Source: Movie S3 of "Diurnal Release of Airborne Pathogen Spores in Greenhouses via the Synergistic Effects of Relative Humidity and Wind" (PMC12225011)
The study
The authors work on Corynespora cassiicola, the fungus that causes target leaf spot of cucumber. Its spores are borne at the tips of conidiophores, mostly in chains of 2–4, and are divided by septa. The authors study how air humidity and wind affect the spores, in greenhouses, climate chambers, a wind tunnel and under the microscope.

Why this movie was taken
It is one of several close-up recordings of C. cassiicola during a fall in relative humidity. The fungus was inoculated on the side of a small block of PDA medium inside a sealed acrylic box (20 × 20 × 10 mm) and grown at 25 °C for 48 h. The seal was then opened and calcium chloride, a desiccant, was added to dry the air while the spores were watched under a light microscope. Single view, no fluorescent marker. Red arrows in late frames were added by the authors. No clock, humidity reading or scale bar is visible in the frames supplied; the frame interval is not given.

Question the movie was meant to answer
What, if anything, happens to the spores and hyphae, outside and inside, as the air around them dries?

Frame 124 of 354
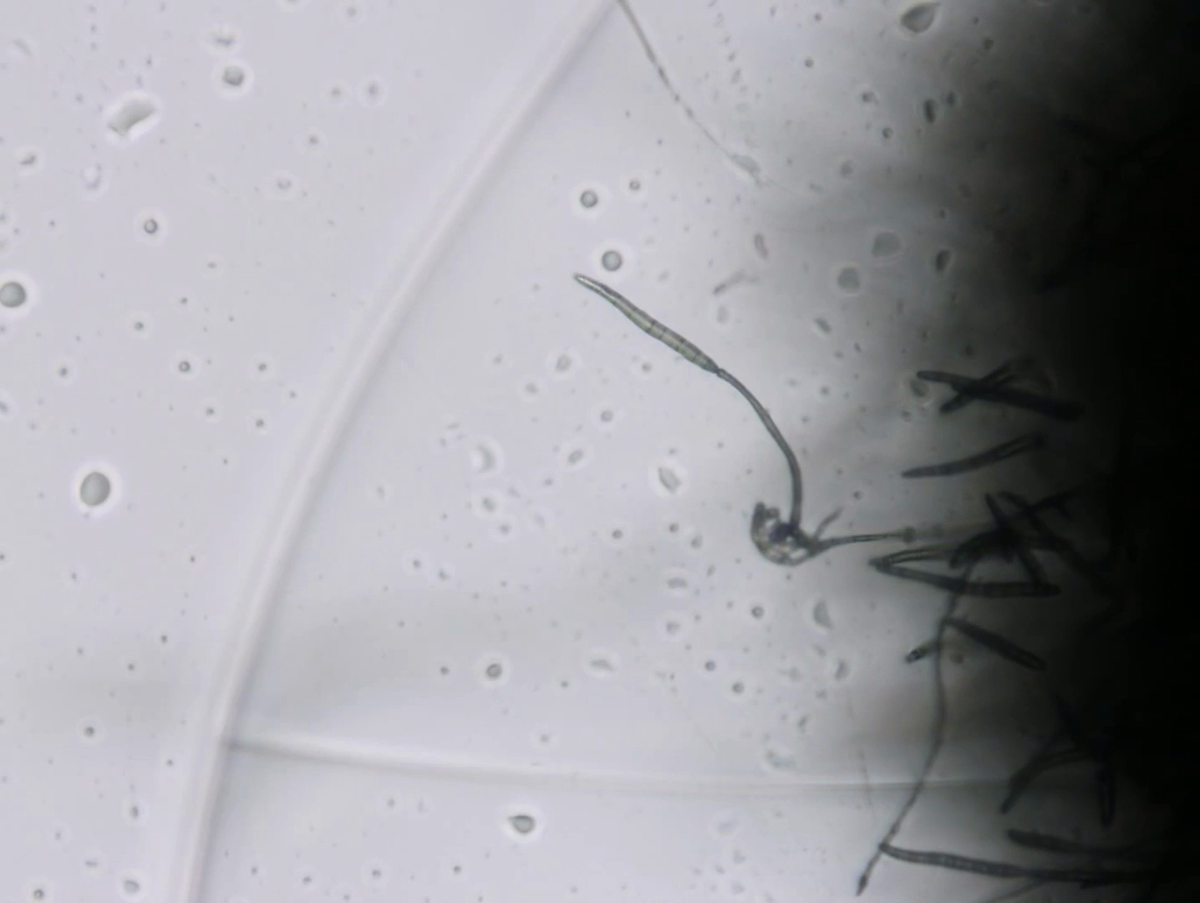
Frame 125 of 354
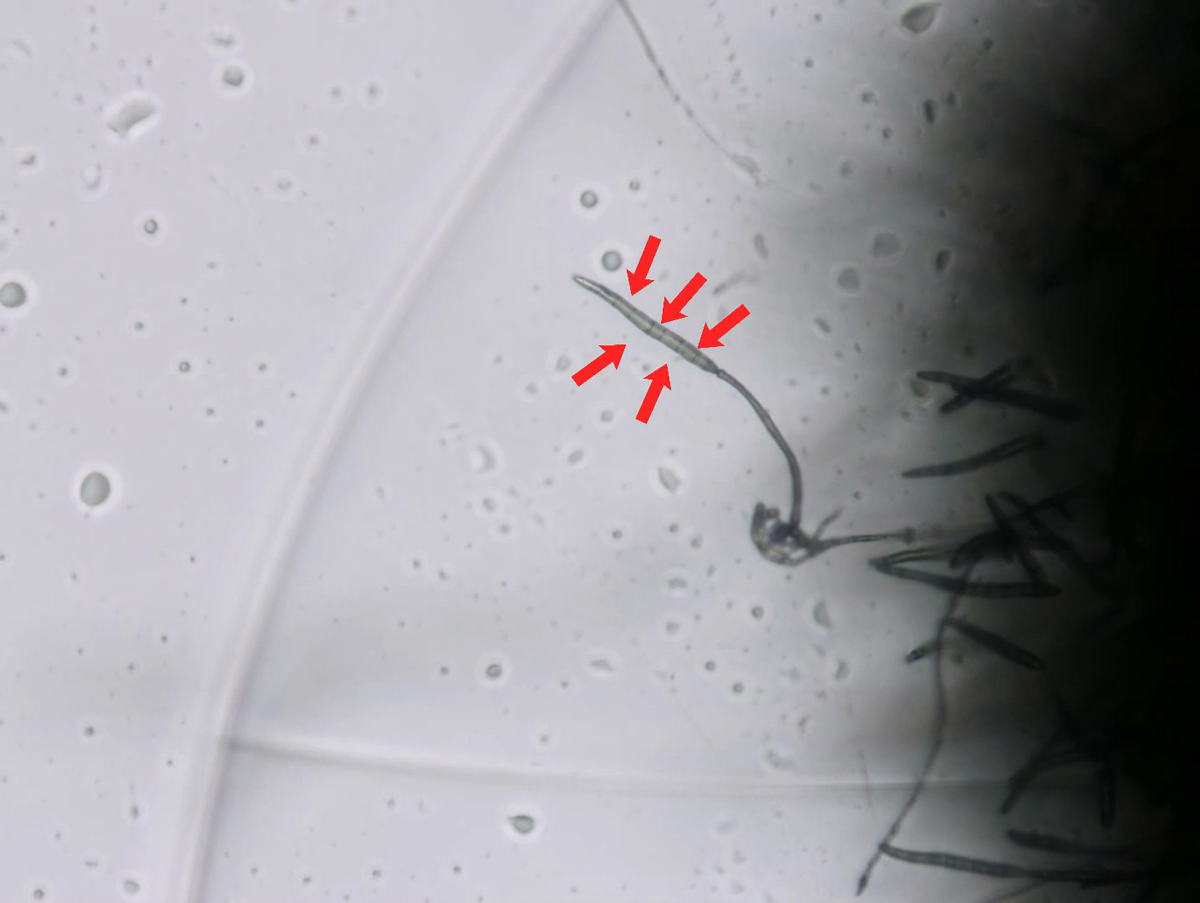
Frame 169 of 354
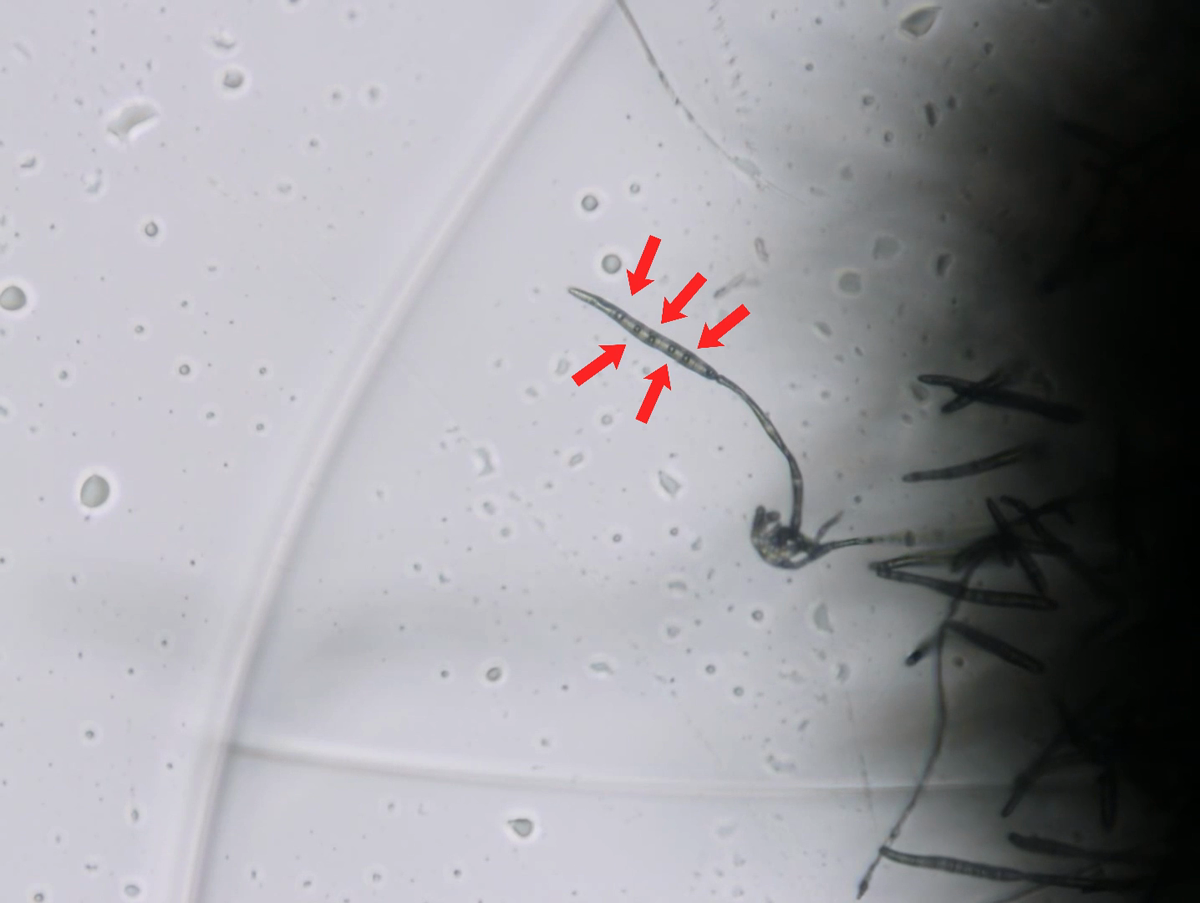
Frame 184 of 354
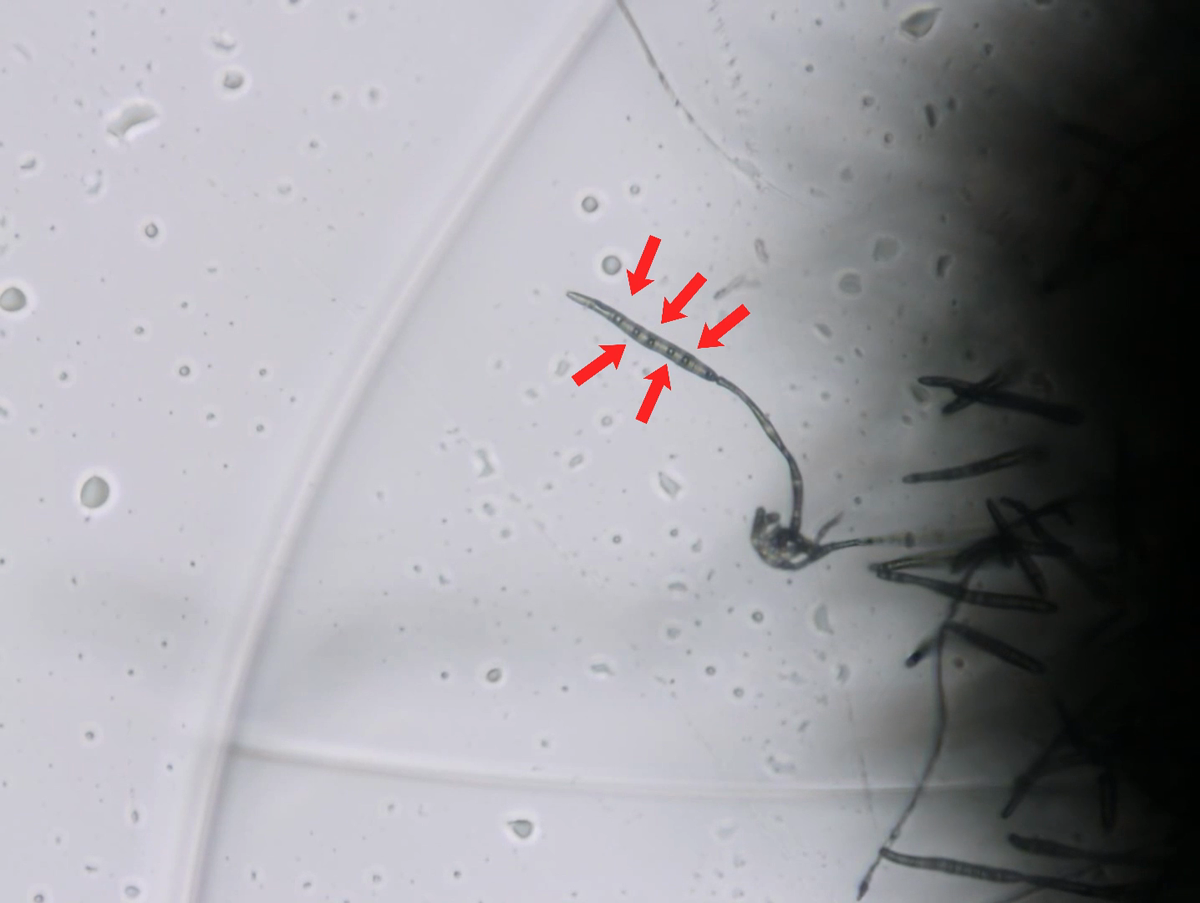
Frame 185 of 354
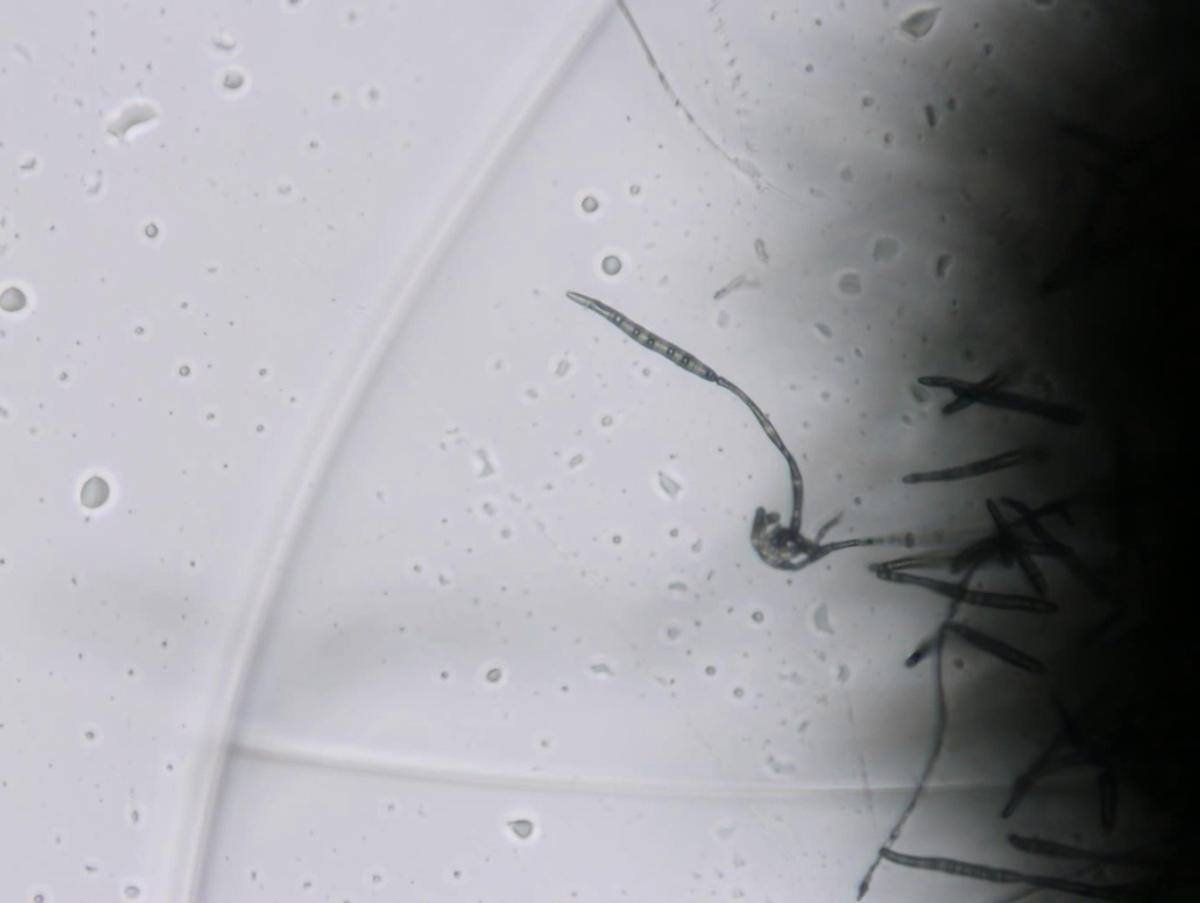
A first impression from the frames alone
Dark-rimmed bubbles snap into being inside the drying spore, one per compartment, and last. Seen: at frames 128, 132, 135, 137-138, 147 and 160 a dark-rimmed bright spot appears within one or two frames between existing cross-walls, then persists to the end. None is distinct while the spore is wet. Known: water held under tension by stiff walls can cavitate suddenly, as in fern sporangia. Inference: each compartment dries behind its own septa until its water ruptures, so the spore ends up partly gas-filled. That could lower its density and change its mechanics before it becomes airborne. Gas content and tension are not measured here.

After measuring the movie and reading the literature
Bubble-like spots snap into a drying spore
In one drying fungal spore, seven lasting bubble-like spots each appeared suddenly at separate moments, as the authors' own arrows and movie legend already point out in general terms.

A spore of this fungus is a row of cells divided by cross-walls. In the one exposed spore of this movie, small dark-rimmed spots appear suddenly as it dries. The first reader saw this correctly. A straightened kymograph shows seven, at frames 128, 132, 135, 138, 147, 160 and 279, each beginning in a single recorded step and lasting to frame 353. The steps are 12 to 43 times ordinary variation, without a comparable earlier step. They do not fire in order, and none forms near the tip. The one-per-compartment claim is weaker. No interval between earlier dark bars holds two spots, but only three of seven lie clear of any earlier bar; two coincide with faint bars and two touch strong ones.

What the spots are was not tested. There is no stain, rewetting, refractive index, undried control or humidity trace. The tension model's mechanical predictions came out against it: of five bubbles that could be tested, none came with a tip step beyond ordinary creep, and two could not be judged. No width rebound is seen at the onsets, judged by eye. A recoil shorter than a frame would be missed. Four of seven spots have a bright centre and widen slowly, as a gas cavity might; three lack the centre, and one narrows. Gas remains the best inference, at about 0.75, because onset is abrupt and without precursor and because the authors label a bubble in a dried spore (Fig 2E). Rupture of water under tension is less certain, at about 0.55. Droplets of fat, or creases of wall or cross-wall, are not excluded.

Similar dark bodies appear at about frames 545, 627 and 921 in the one bystander spore measured in Movie 1, although the text describes that movie as without gas bubbles. Movie 2 shows no clear lasting bubble in the frames viewed. In Movie 1 the circled chain had separated by frame 399, before those bodies formed, though in a different spore.

The finding is not new. This movie's own legend says visible air bubbles were produced inside the spores, the red arrows mark them, and the text gives the stretched-solution explanation and says earlier studies mentioned such bubbles in this species. A lichen paper cites Ingold's 1956 report of a reversible gas phase in viable spores, and disputes cavitation in lichen hyphae.

What is left is the timing in one spore, and a hint that bubbles can form without a visible jolt although the hypothesis links the two. Claims about density and flight are untested. The interest is low.

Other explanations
1. Lipid droplets or vacuoles, or existing granules made visible by shrinkage. For: no stain; faint earlier bars lie at 2 of 7 sites; 3 of 7 lack a bright centre. Against: single-step onset without precursor in 7 of 7. About 0.12.
2. Refocus or tilt. For: background change and width shifts at frame 122. Against: 7 onsets spread over 128-279, neighbours unchanged, background normal. About 0.03.
3. Wall or septum creasing or buckling. For: Fig 2C wrinkled spores; stalk flattens; 4 of 7 spots at or beside earlier bars; Movie 1's event at 921 looks like a double bar. Against: outline hardly changes; 4 of 7 bright-centred and widening. About 0.10, likelier for the weak 34 px spot.
4. Repeated or compressed frames exaggerating suddenness: limits timing, not existence.
5. Within the gas reading, air entry through wall or septal pore versus rupture of the liquid cannot be separated.

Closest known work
Nearest: PMC12225011 (opened; the source): same movie, same bubbles, same tension explanation. Left as new: only the timing in one spore (7 separate onsets, no order, 0 of 5 with a jolt).
PMC12536064 (opened, passages): cites Ingold 1956 'A gas phase in viable spores' and Milburn 1970 for ascospores, bubbles appearing on drying and disappearing on rewetting; itself disputes cavitation in lichen hyphae. Same: gas phases in drying fungal cells. Differs: other fungi, no live onset record. The 1956 and 1970 papers were not opened.
PMC4596474 (found, not opened): fern sporangium, analogy only.
PMC9687187, PMC8478286 (found, not opened): humidity/sporulation and airborne dispersal of C. cassiicola.

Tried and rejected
Jolt at onset: not found in 5 of 5 testable events; the same measurement does register larger steps at 125, 127 and 167. Width rebound: not seen by eye in the traces, no formal step test. 'Each compartment nucleates its own bubble' narrowed: 7 of 8 or 7 of 10 intervals, only 3 of 7 spots clear of earlier bars. Bubbles as the cause of release: not supported in Movie 1, where the circled chain separates between frames 319 and 399, before the bystander's bodies at 545 on, though that is another spore. Angle jump at frame 124 is from my path fit changing and was not used. A second Movie 1 kymograph was misplaced (right). Several searches returned mainly unrelated ultrasound papers; older spore-discharge papers were not found.

